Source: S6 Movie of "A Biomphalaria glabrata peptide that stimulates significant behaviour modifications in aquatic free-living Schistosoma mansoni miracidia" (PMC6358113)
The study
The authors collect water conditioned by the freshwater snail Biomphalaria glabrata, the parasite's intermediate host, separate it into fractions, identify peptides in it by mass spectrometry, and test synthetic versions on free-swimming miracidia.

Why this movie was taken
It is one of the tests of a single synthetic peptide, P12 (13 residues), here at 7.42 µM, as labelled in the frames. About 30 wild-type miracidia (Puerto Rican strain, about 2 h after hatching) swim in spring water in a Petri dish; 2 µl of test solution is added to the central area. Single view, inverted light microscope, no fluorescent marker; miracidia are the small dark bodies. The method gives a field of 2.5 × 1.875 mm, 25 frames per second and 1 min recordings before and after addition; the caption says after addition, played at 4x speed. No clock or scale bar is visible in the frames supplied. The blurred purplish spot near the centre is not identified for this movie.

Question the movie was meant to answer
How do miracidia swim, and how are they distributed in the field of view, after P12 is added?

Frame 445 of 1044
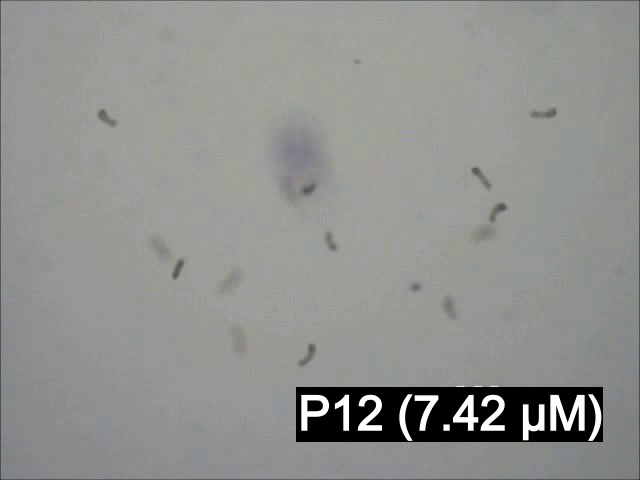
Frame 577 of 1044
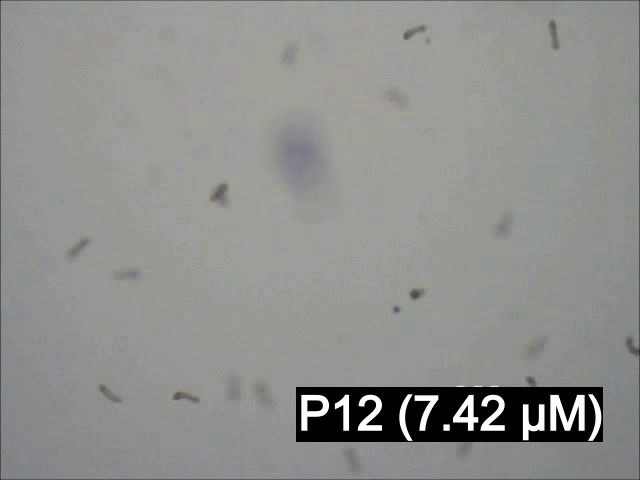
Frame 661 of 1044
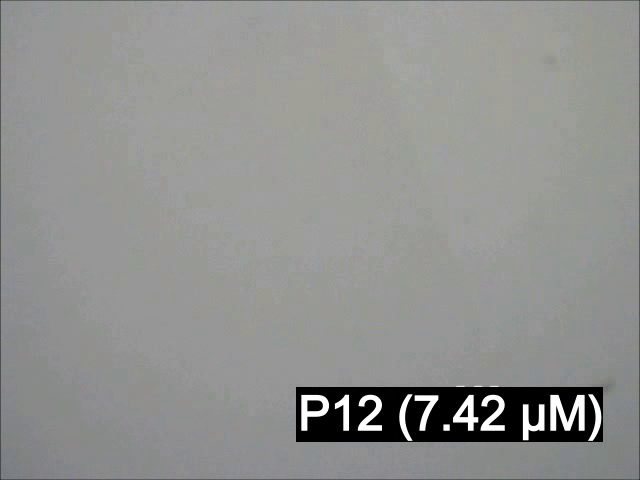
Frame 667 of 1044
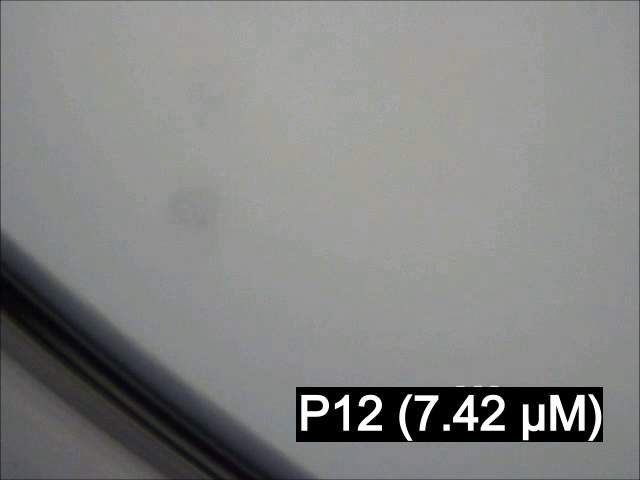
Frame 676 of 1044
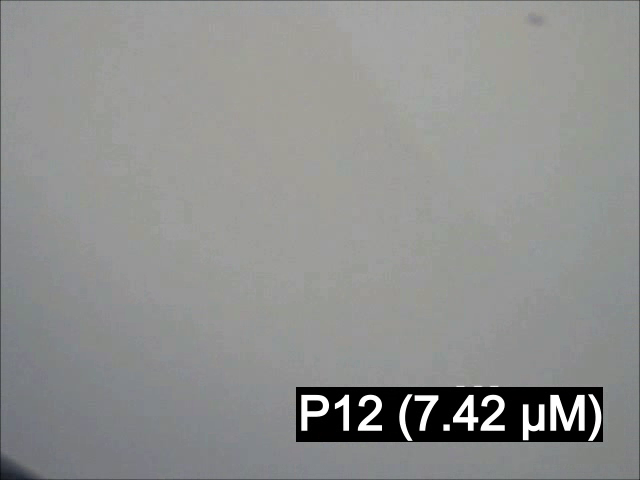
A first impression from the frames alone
Closed circles about two body lengths wide imply that axial rolling is stopped or cancelled, not just that the body is bent. Seen: after dosing, curved larvae loop in circles about 0.2-0.3 mm across with separate centres, whereas larvae before dosing crossed the same field almost straight. Established: swimming miracidia normally roll about the long axis. Inference: in a rolling larva, a bend fixed in the body should give a helix or wobble with little net turning, not a closed circle. P12-exposed larvae would therefore have to stop rolling, move the bend round the body in step with the roll, or circle because a surface biases them. The straight swimmers before dosing argue against a surface effect unless the larvae also changed depth. This would make the response a coordinated change in ciliary beat and muscle, beyond simple slowing and turning.

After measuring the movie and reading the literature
Peptide-exposed larvae circle with bends mostly facing inward
In one movie, after a snail peptide is added, parasite larvae that swim in tight rings keep the hollow of their bent body facing the middle in 182 of 194 views, so the bend is not swung round by free rolling, but rolling itself was never seen and a nearby surface may be part of the cause.

Three tests this claim needs could not be run: seeing the roll itself, filming peptide-free larvae near a surface, and measuring depth. What follows is indirect and, for the rings, comes from one movie.

The circles are real but less general than stated. Projections show closed rings with separate centres after dosing. Of 157 isolated windows, 47 fit a closed circle, merging into 26 episodes about 0.18 mm across, some 1.5 body lengths. The other 110 windows do not fit, blurred larvae almost never do (1 of 30), and only one of the fitted windows falls in the last section. Bodies go from nearly straight to strongly curved, but the pre-dose sample is 8 bodies.

The main result needs no tracking. If a larva rolled freely with a bend fixed in its body, the hollow would face outward as often as inward. In the rings it faces inward in 182 of 194 tangent views, and in 89% of all 255 in-focus views. Body curvature is close to, though a little less than, ring curvature. So in these rings the bend stays in the plane of the circle. A bend moved round the body exactly in step with rolling would look the same. In the active HPLC fraction the bend also points into the turn (21 of 22 steps) and keeps its side (11 of 12); in the 0.742 uM movie it points into the turn in about 11 of 13 but keeps its side in only 4 of 7.

The reader set aside a surface effect too quickly. The darker end, usually the leading one, points the same way round in 20 of 21 readable episodes. Bent larvae in open water should circle both ways. This suggests a surface or another asymmetry of the dish. Against making this a rule, 24-37% of all curved bodies have the other hand, the dark end leads in only 14 of 23 steps in the crowded section, and the bias is absent in the HPLC movie and reversed in the 0.742 uM movie. Pre-dose larvae are also fainter than ring larvae, so they may have swum at another depth; they do not rule a surface out.

The paper plots the looping and measures slowing, turning and tortuosity (Fig 5, S3 Table), and labels 'circling' with mucus. In what I read it does not describe bend side, rolling or sense. My four searches were limited.

Verdict: circling confirmed in part; loss of free rolling in these rings likely but inferred; a peptide-driven change in cilia and muscle not shown.

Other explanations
1. Free rolling with a body-fixed bend; circles are helices seen end-on. Against: 182/194 inward. My filters dropped short bodies (under 21 px), so foreshortening was not fully tested. 0.07.
2. Bend moved round the body by muscle in step with continued rolling (the reader's second option). Same pictures; not excluded. 0.12.
3. A surface stops or biases rolling and the peptide only bends, slows or gathers larvae there. For: one-way rings in S6, fainter pre-dose larvae. Against: weakly, straight dark bodies early after dosing. Compatible with the bend result. 0.4.
4. Pivoting on the front end (the paper describes rotation from the anterior point for mucus). Against: bodies lie along a 90 um radius. Some near-stationary larvae may be this. 0.05 for rings.
5. Linking or aliasing artefact. Ring membership uses isolated larvae; bend side and dark-end sense are read within single frames. 0.03. Roll locked to the frame interval is possible in principle but unlikely across many larvae.

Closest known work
Nearest opened: PMC6358113 (the source): the same looping, with slowing, turning and tortuosity measured. Left as new: the inward side of the bend in rings, its match to ring radius, and the one-way sense in S6. PMC13026224 (passages opened): similar assay with neuropeptides using the same track measures; no bend, roll or circling analysis in those passages. Not opened: PMC7369018 (bird schistosome miracidia, chemotactic swimming) and PMC8531007 (Tetrahymena helical swimming), both from a check. One-way circling of chiral swimmers near walls is established knowledge, not looked up here.

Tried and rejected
Frame-to-frame tracking of the crowded S6 field fragmented and mislinked; replaced by isolated-window ring fits. Rotation sense from angular steps was rejected as aliased (episode means scatter from -175 to 172 deg). If the step is about 212 deg in the dark-end direction, speed is about 1.04 mm/s, near the paper's 1.12, a consistency check only. Folders other4 and other8 were already in the sandbox, not opened by me; identity inferred. other8 shows no hand bias (75/153); other4's 184/187 sits almost all in one sector and is probably a static object, so is ignored. S9 shows one stationary larva beside debris and gives no roll test.

